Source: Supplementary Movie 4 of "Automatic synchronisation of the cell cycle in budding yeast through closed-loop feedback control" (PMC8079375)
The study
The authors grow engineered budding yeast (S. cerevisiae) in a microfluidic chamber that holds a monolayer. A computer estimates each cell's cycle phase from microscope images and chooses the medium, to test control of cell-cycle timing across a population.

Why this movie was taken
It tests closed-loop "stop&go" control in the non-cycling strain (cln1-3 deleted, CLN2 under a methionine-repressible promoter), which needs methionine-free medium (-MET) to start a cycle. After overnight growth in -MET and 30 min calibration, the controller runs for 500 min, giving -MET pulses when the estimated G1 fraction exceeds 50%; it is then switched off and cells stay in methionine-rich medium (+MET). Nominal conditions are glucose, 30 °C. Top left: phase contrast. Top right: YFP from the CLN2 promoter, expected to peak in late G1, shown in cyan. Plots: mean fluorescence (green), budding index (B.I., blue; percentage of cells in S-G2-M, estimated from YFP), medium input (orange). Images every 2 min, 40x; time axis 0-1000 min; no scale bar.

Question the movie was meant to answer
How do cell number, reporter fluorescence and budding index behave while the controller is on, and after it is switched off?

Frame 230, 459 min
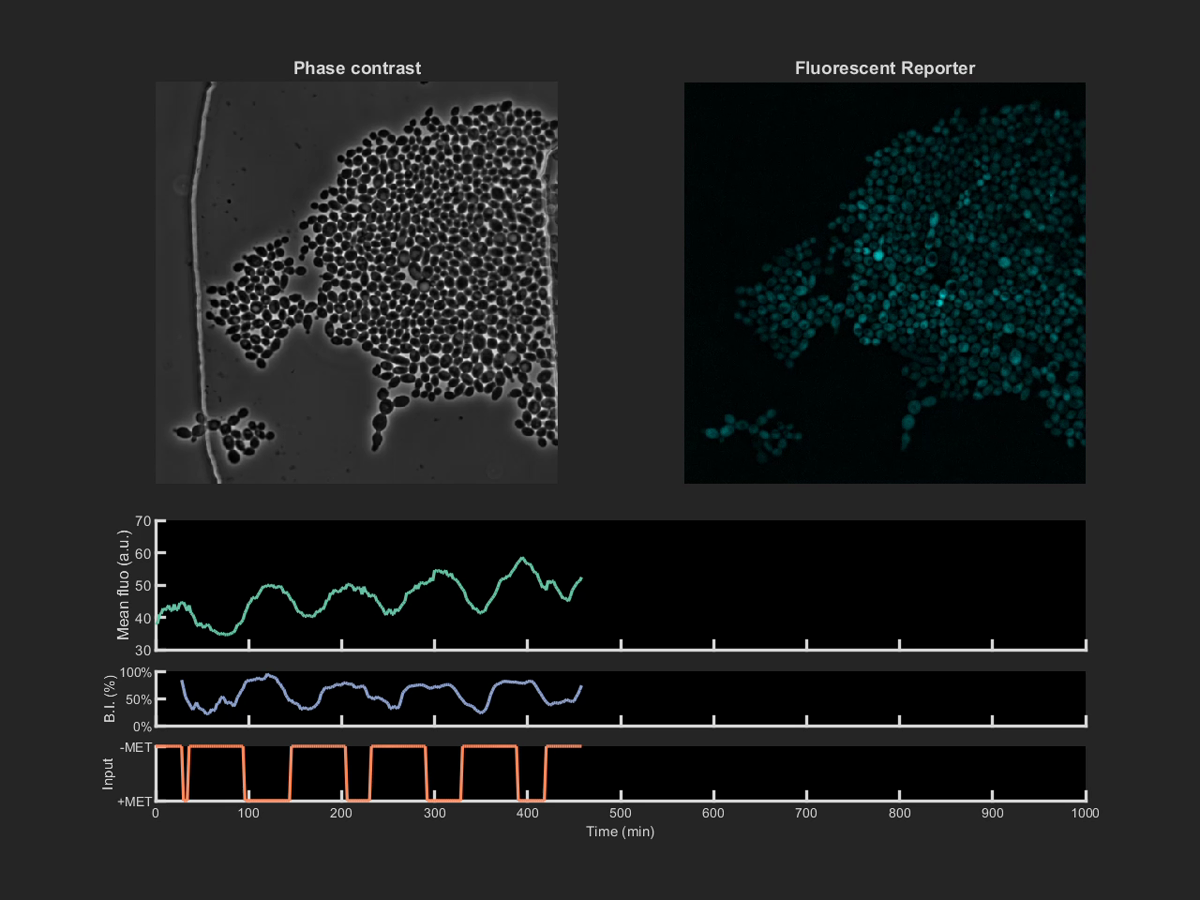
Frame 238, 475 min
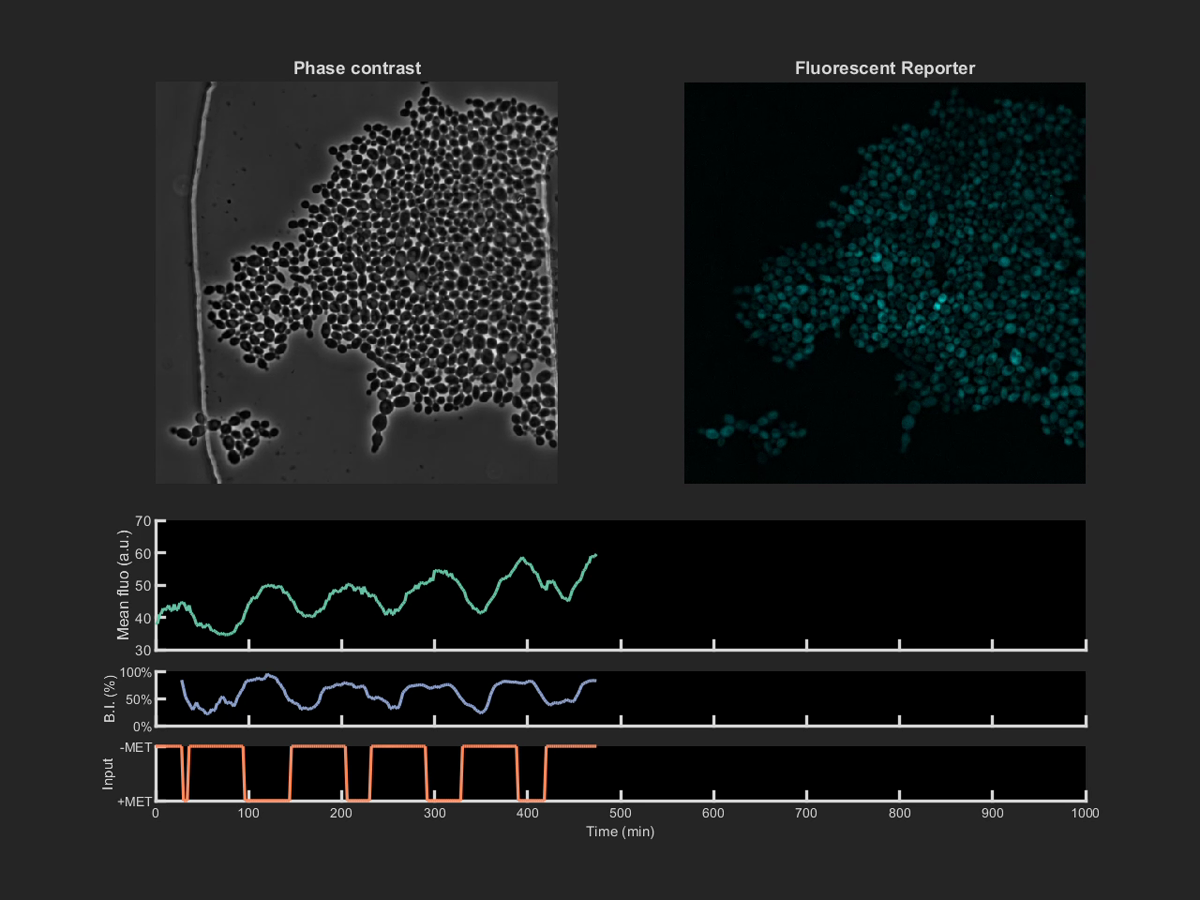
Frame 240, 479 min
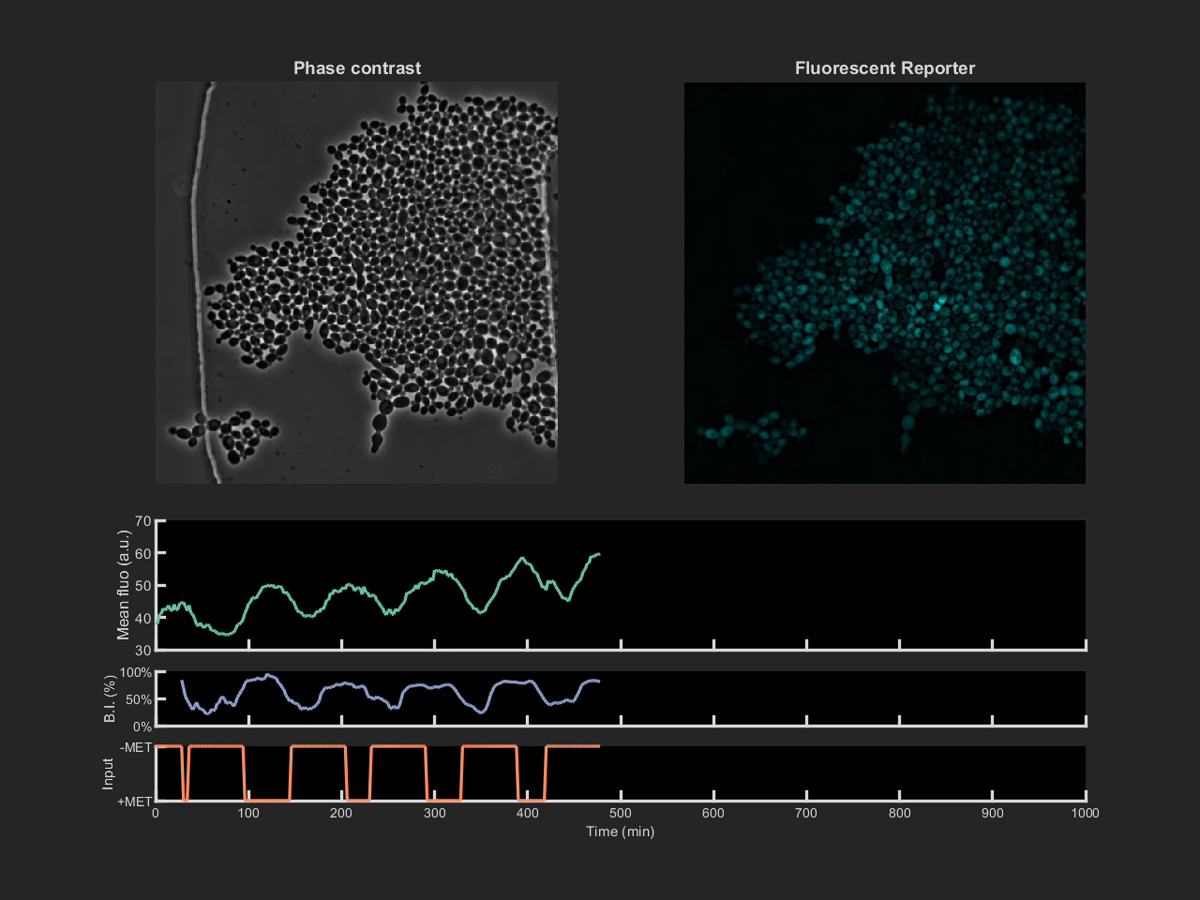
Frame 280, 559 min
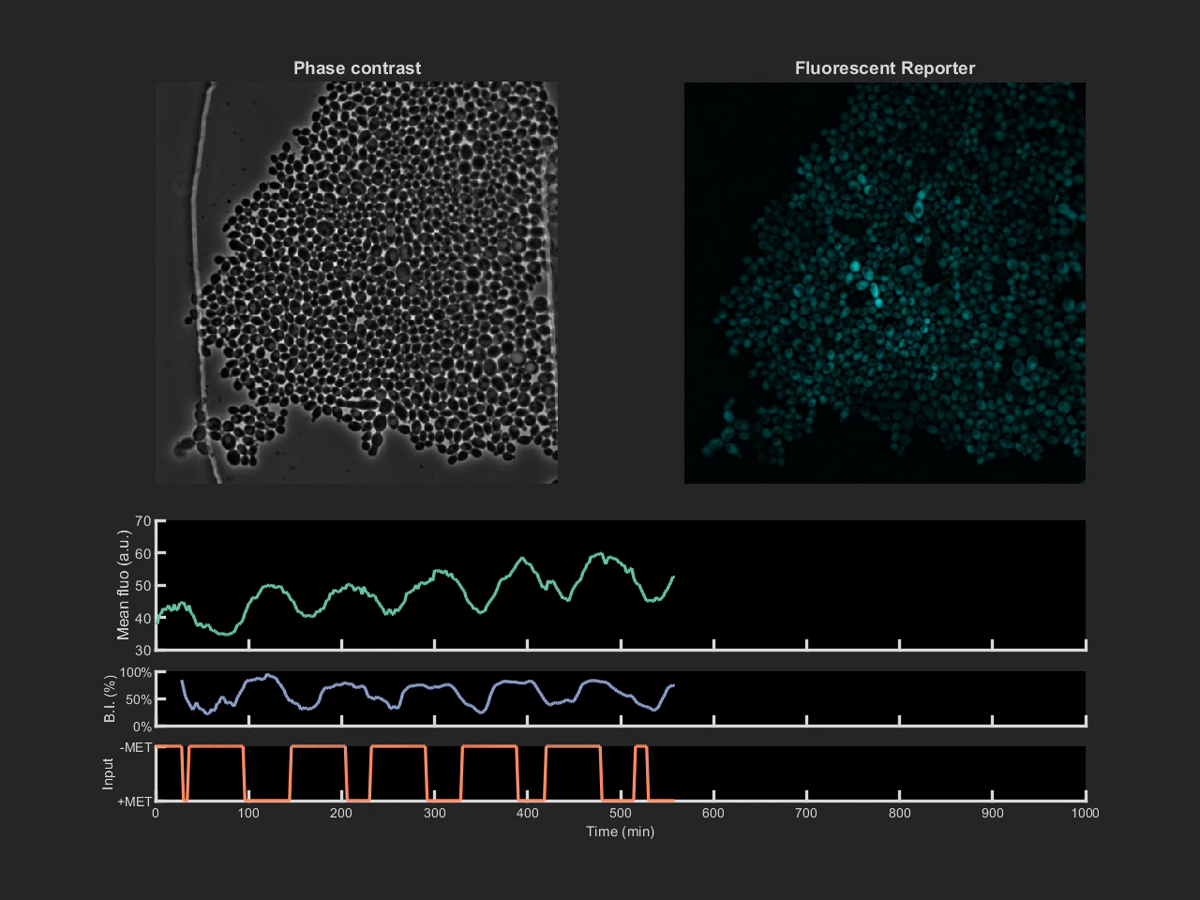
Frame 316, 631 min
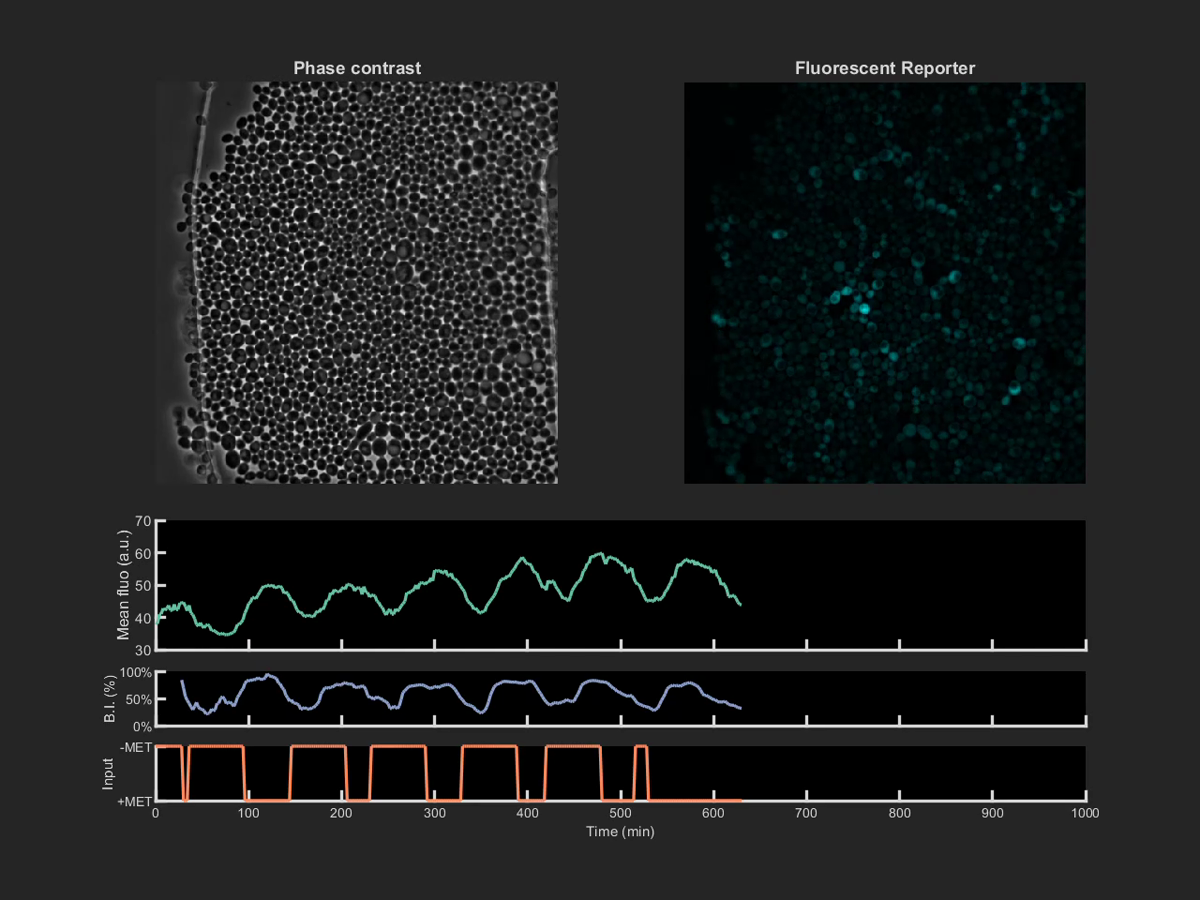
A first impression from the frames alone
A pulse of about 15 min drives a wave as tall, and peaking at about the same time, as 60-min pulses. Seen: the last -MET pulse lasts only about 515-530 min, yet mean YFP climbs from about 45 to 58 and the index reaches about 80%. YFP peaks about 60 min after pulse onset, close to the roughly 60-75 min seen in waves 2-5, when -MET stayed on throughout the rise. Established: cells past Start do not need more Cln2, and brief Cln2 pulses can release cln1-3 cells. Inference: the wave is a stereotyped, self-limited response, and most of each 60-min pulse is unnecessary for commitment. The surplus Cln2 may only prolong polarised growth or admit late starters, loosening synchrony. Slow methionine wash-in could make the real pulse longer than the commanded one.

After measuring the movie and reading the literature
A 15-minute trigger can match an hour-long one
In one run, when the last methionine-free pulse was cut to 15 minutes, the yeast's plotted reporter wave was as tall and on the same schedule as waves after one-hour pulses, as earlier work on this type of strain predicts, although a similar cut pulse in a cooler run gave a weaker wave.

Two limits come first. The 15-min pulse is a single event, and the one comparable cut pulse, at 27 degrees C, gave a weaker wave. And methionine in the chamber was not measured, so 15 min is a commanded time.

In this strain G1 cells wait for Cln2, made only when methionine is removed. The controller gave pulses of about an hour, but its last was cut off by the end of the control period. The first reader noticed that the plotted wave after this stub was as large as the others. That is correct for the traces: the wave starts rising 17 min after onset, peaks at 58 min and gains 12 units; waves 2-5 start at 18-20, peak at 56-75 and gain 9-15.5. The first hour-long pulse gave a later wave, so four of five match. The index crosses 50% at 31 min, a quarter of an hour after methionine was commanded back.

Displayed pixels show the rise at nearly the same moment across the sheet, but at half the height of wave 4, though above wave 5. Because the index comes from the reporter, I counted cell bodies: number rises about 1.6-fold between 549 and 609 min, holds to 689 min, then drifts up without a pulse. So cells budded as well as glowed. The authors' own count rises by about 28%, less than in wave 5, with the field already filling. Equal division yield is therefore not shown.

Pulses of about 19 min in Movie 3 (6 of 6, the first 22 min) and 30 min in Movie 2 (11 of 12) precede waves with similar peak times.

The likely cause, inferred and not tested here, is ordinary: a brief Cln2 supply flips Start and the reporter burst ends by itself. It was measured in the same strain design earlier: most cells stay in G1 after 2.5 min, all pass after 20, and 10-20 min pulses drove coherent cycles in 2008. Fifteen minutes lies near that threshold, so a stretch of 5-10 min by slow washout would matter and is not excluded. The 27 degree case and slow synchronisation by 20-min pulses at 75 min period show that 'most of the hour is unnecessary' is no general rule. That surplus Cln2 loosens synchrony is untested here; a model of a related strain predicts it.

Fig. 3f-j plots it all without remark in the text read. By-products are two label mismatches: 30 min in Methods against 60 in the movie, and 30 min in Fig. 2t against about 19 in Movie 3. Real, known in substance, low interest.

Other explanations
1. Slow washout made the real pulse clearly longer than 15 min (about 15% as the main cause; some stretch is likely). For: medium is mixed by moving syringe heights and no dye trace appears in passages read. The absence of a slow front and constant latency from onset speak to arrival of -MET, not to its removal, so they do not exclude this. A 5-10 min stretch would reach the published saturating length; the switch would still explain the rest.
2. Cells already past Start before 515 min (under 5%). Against: index and YFP are still falling at 515 and bottom at +17 to +20 min. With no further pulse, YFP falls for about 80 min after the wave 6 peak, against about 56 min before wave 6; in one replicate whose last pulse ended near 510 min, YFP stays low until about 640 min.
3. Methionine-independent leak (under 5% for wave 6). For: after 660 min YFP and index rise without a pulse and the body measure drifts up 0.39 log units; the +MET control also climbs. Against: slow, unsynchronised, over 100 min later.
4. Display or dark-frame artefact (about 5% for height, under 2% for the wave itself): timing is in raw pixels and number, but raw height disagrees with wave 4. Bleaching was not measured.

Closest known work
PMC2797597 (opened), nearest: cln1-3 MET3pr-CLN2 cells given -MET pulses of 2.5 to 20 min; released fraction rises sharply from 0 to 1, all cells pass at 20 min, and the reporter response is transient. Same logic and conclusion, scored per cell with Whi5-GFP; 60-min pulses are not compared in the passages read.
PMC2194624 (opened): periodic 10-20 min pulses drive coherent cycles in cln1-3 MET3-CLN2 cells; Whi5 exits 18 +/- 2.5 min after onset.
PMC4016136 (opened): model of MET3-CLN2 pulses in cln3 cells; 20-40 min is optimal and longer pulses reduce synchrony, so 'surplus loosens synchrony' is already proposed in simulation.
PMC8079375 (source, opened): plots the event.
Left as new: only a side-by-side of one 15-min and five 60-min waves in one colony, already visible in Fig. 3.

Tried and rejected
The first cell count missed most cells (overlay) and was discarded; the blob count looked right by overlay but splits some vacuolate cells. Sheet-flow correction before about 450 min gave impossible contraction, so the wave-5 yield is only a rough comparison. Automated trough and index readings for Movie 3 failed because both signals creep up before pulses. Raw YFP peak times for wave 5 scatter (+31 to +65). I dropped two arguments of my first draft: that constant latency from onset argues against slow washout, and that cell number simply stops after wave 6. Five literature searches found no population wave-shape comparison of 15 against 60 min; not exhaustive.

